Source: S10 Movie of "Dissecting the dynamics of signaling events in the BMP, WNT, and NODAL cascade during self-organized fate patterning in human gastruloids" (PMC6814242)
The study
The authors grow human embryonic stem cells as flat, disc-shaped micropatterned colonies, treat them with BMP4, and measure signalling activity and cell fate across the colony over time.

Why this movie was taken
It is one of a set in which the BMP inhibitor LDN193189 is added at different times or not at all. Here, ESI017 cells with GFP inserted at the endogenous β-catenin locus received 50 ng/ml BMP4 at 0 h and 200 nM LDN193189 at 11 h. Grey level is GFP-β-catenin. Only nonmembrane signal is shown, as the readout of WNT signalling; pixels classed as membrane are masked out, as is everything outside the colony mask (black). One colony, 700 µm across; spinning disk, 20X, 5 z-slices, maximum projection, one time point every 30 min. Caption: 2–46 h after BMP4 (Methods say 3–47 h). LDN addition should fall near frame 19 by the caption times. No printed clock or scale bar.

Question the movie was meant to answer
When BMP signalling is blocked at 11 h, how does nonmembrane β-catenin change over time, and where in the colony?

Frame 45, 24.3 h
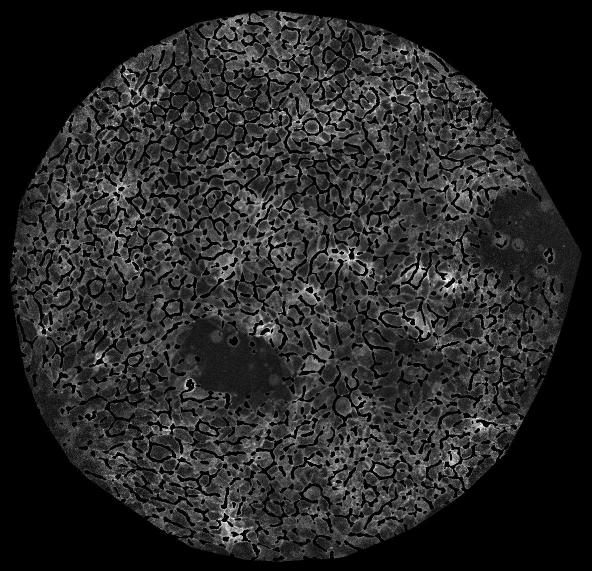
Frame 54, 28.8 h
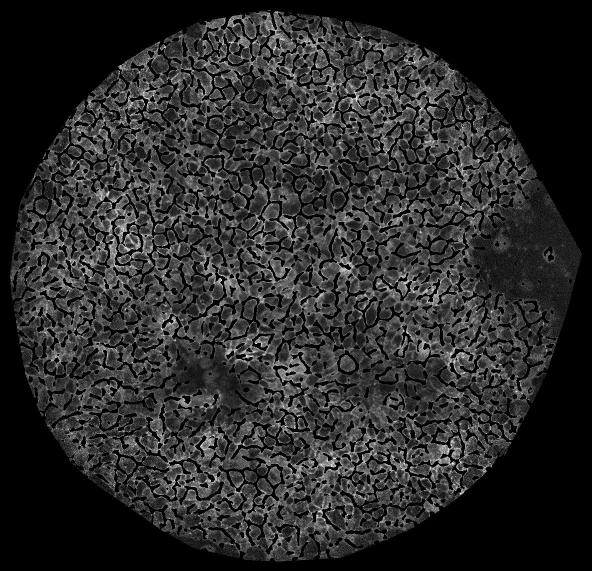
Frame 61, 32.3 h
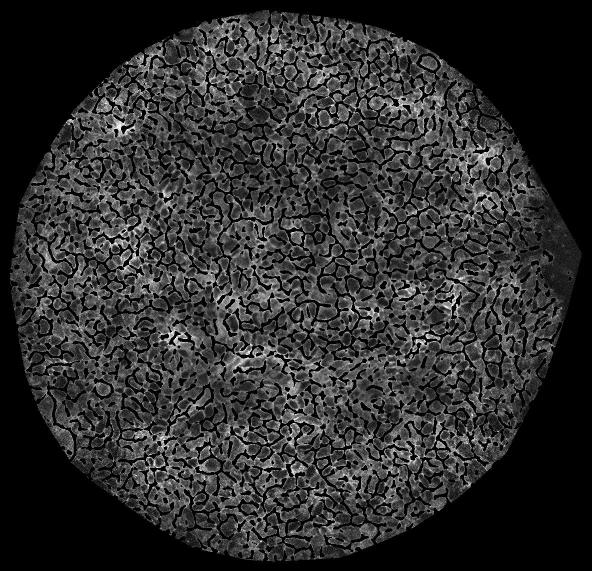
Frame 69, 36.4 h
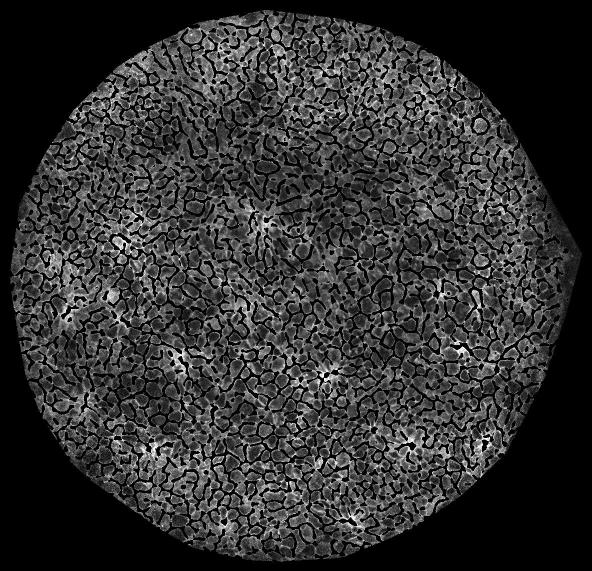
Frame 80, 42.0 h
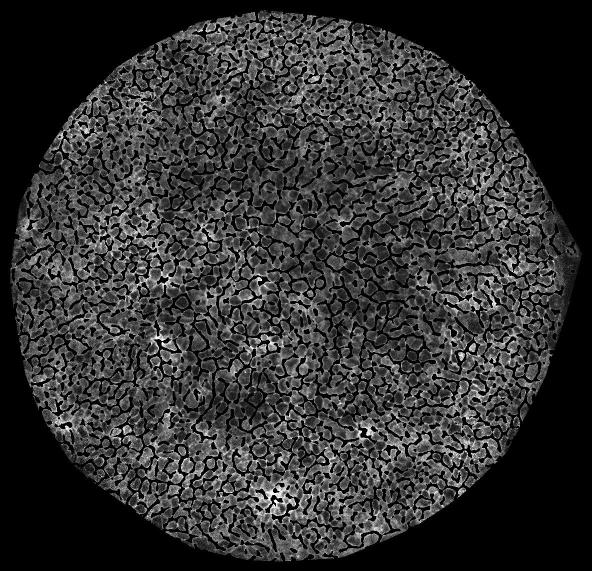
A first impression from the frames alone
A late nonmembrane β-catenin belt forms more than 10 h after BMP block and does not move inward. Seen: the epithelium shows no ring at 11-24 h. It brightens broadly after about 24 h, then forms an uneven outer belt from about 32 h that holds its radius to 46 h. Established: BMP4 induces WNT, and the response normally becomes patterned from the edge inward. Inference: cells may need BMP only briefly to commit to a WNT response, and need it for longer to shift that response inward. This separates starting the response from positioning it. The notes' comparison supports the idea: the sibling without LDN forms its belt farther in and then fills the centre. Thickness and crowding remain rival explanations.

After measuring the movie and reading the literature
Late outer WNT belt after early BMP block
In one disc of human stem cells whose BMP signal was blocked at 11 h, the WNT readout β-catenin still rose about 20 h later in a weak outer band whose brightest point did not measurably move; the source paper already plots and discusses this, and a disc blocked from the start makes a dimmer band at about the same place.

What cannot be tested comes first. These movies hold one colony per condition and no thickness marker, transcriptional reporter or post-LDN block of WNT secretion. Whether the belt is WNT pathway activity, and what places it, is inference.

What is seen is clear. In the colony blocked at 11 h, nonmembrane β-catenin shows little radial preference through about 24 h, apart from a borderline outer excess at frames 16-22. It then brightens broadly and becomes higher in an outer band. Belt over deep tissue rises from 1.03 at frames 43-48 to 1.26 at frames 72-77, when 12 of 12 sectors agree; earlier only 8 or 9 did. The peak sits at 65-85 µm. Its slope is +0.5 µm/h with an interval of -1.5 to 3.0, which overlaps that of one control, so movement is undetected rather than excluded. The band's inner border does creep inward, from about 115 to 145 µm. Local membrane density does not explain the band.

All 3 LDN colonies end with an outer belt and both controls end with a deeper peak. The colony blocked at 0 h is the useful comparison. It also forms a late belt near 65-75 µm, dimmer by 17 grey levels at the end, but with no detected difference in background-subtracted contrast (0.00, interval -0.18 to 0.21). Its margin refills late, so its timing and slope are unreliable. Even so, a late belt at this place is not evidence that 11 h of BMP committed the tissue to start one. Longer BMP goes with a brighter belt, and uninterrupted BMP with a peak displaced from the rim. Blocking at 23 h gives a similar radius to 11 h and, if anything, slight outward drift. The reader's split between starting and positioning is therefore only partly supported.

The paper reports the observation. Fig 5B-D plot the late threshold crossing, the peak near 50-75 µm and the constrained front for three colonies. S6B shows the small hump with LDN at 0 h. S7D repeats the outward shift with LDN at 13 h in a separate set, with BRA highest at the rim. The text says that the peak moves toward the edge and that WNT sustains itself without BMP. It also admits that its model misses the shift and suggests that BMP represses WNT in rim cells; Fig 10C indeed shows no belt.

Verdict: a correct reading of a plotted result. The residue is small: BMP duration changes the level of the belt without a detected change in relative contrast, a comparison already visible in S6B.

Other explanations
1. Brief BMP commits tissue to a WNT response positioned later (reader). For: higher amplitude with 11 h than 0 h of BMP; BRA absent with LDN at 0 h, strong at the rim with LDN at 10 h. Against: LDN0 has a belt of indistinguishable contrast. About 30% as an added truth about amplitude or fate; about 10% for existence of the belt.
2. Thickness or geometry of the rim in a maximum projection. For: DAPI has a dimmer centre in LDN colonies; β-catenin was not DAPI-normalised by the authors (S9 Fig); belts in 3 of 3 LDN colonies. Against: membrane density explains nothing in S10 and 2 of 2 controls end reversed. Untestable here. About 35% as a contributor, about 10% as the whole effect.
3. Cells refilling the retracted margin. For: LDN0 refills late. Against: S10 is 90% tissue by f45 and tissue-only masking keeps the belt. About 10% for S10; it is a larger concern for LDN0, whose onset and peak slope are therefore unreliable.
4. Incomplete membrane masking. It could add to the level; untested. About 15%.
5. Residual BMP activity. pSMAD1 is near background-level flat in all LDN conditions at 44 h. About 5%.

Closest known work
PMC6814242 (opened; source paper, nearest known): same movie, same measurement and the same main conclusion. Left over: an explicit statement that relative belt contrast does not detectably differ between LDN at 0, 11 and 23 h; S6B already displays the profiles.
PMC6398983 (passages opened): BMP response confined to the edge by about 12 h, inward Nodal wave from about 25 h. SMAD signalling; no timed-LDN β-catenin result in the passages read.
PMC10874454 (passages opened): timed BMP shutdown with LDN and integrated BMP setting fate; IWP2 present in those experiments, so no WNT belt tested.
PMC12713756 (not opened; search abstract only): optogenetic WNT timing with BMP priming in 2D gastruloids.

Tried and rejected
Bare substrate as cause: late belt survives tissue masking. Crowding: no change in S10. Frozen or repeated frames: none. f39 brightening as the start of the rise: brief and shared by sibling wells. One bright sector: 12 of 12 sectors at f72-77, though only 8-9 of 12 at f59-70. My first statement that LDN0 and LDN11 contrasts are 'equal' was tested and narrowed to no detected difference. My first statement that the S9 peak is stationary was dropped (slope interval -2.0 to 9.3). Searches returned no independent report of timed-LDN β-catenin; open papers only.

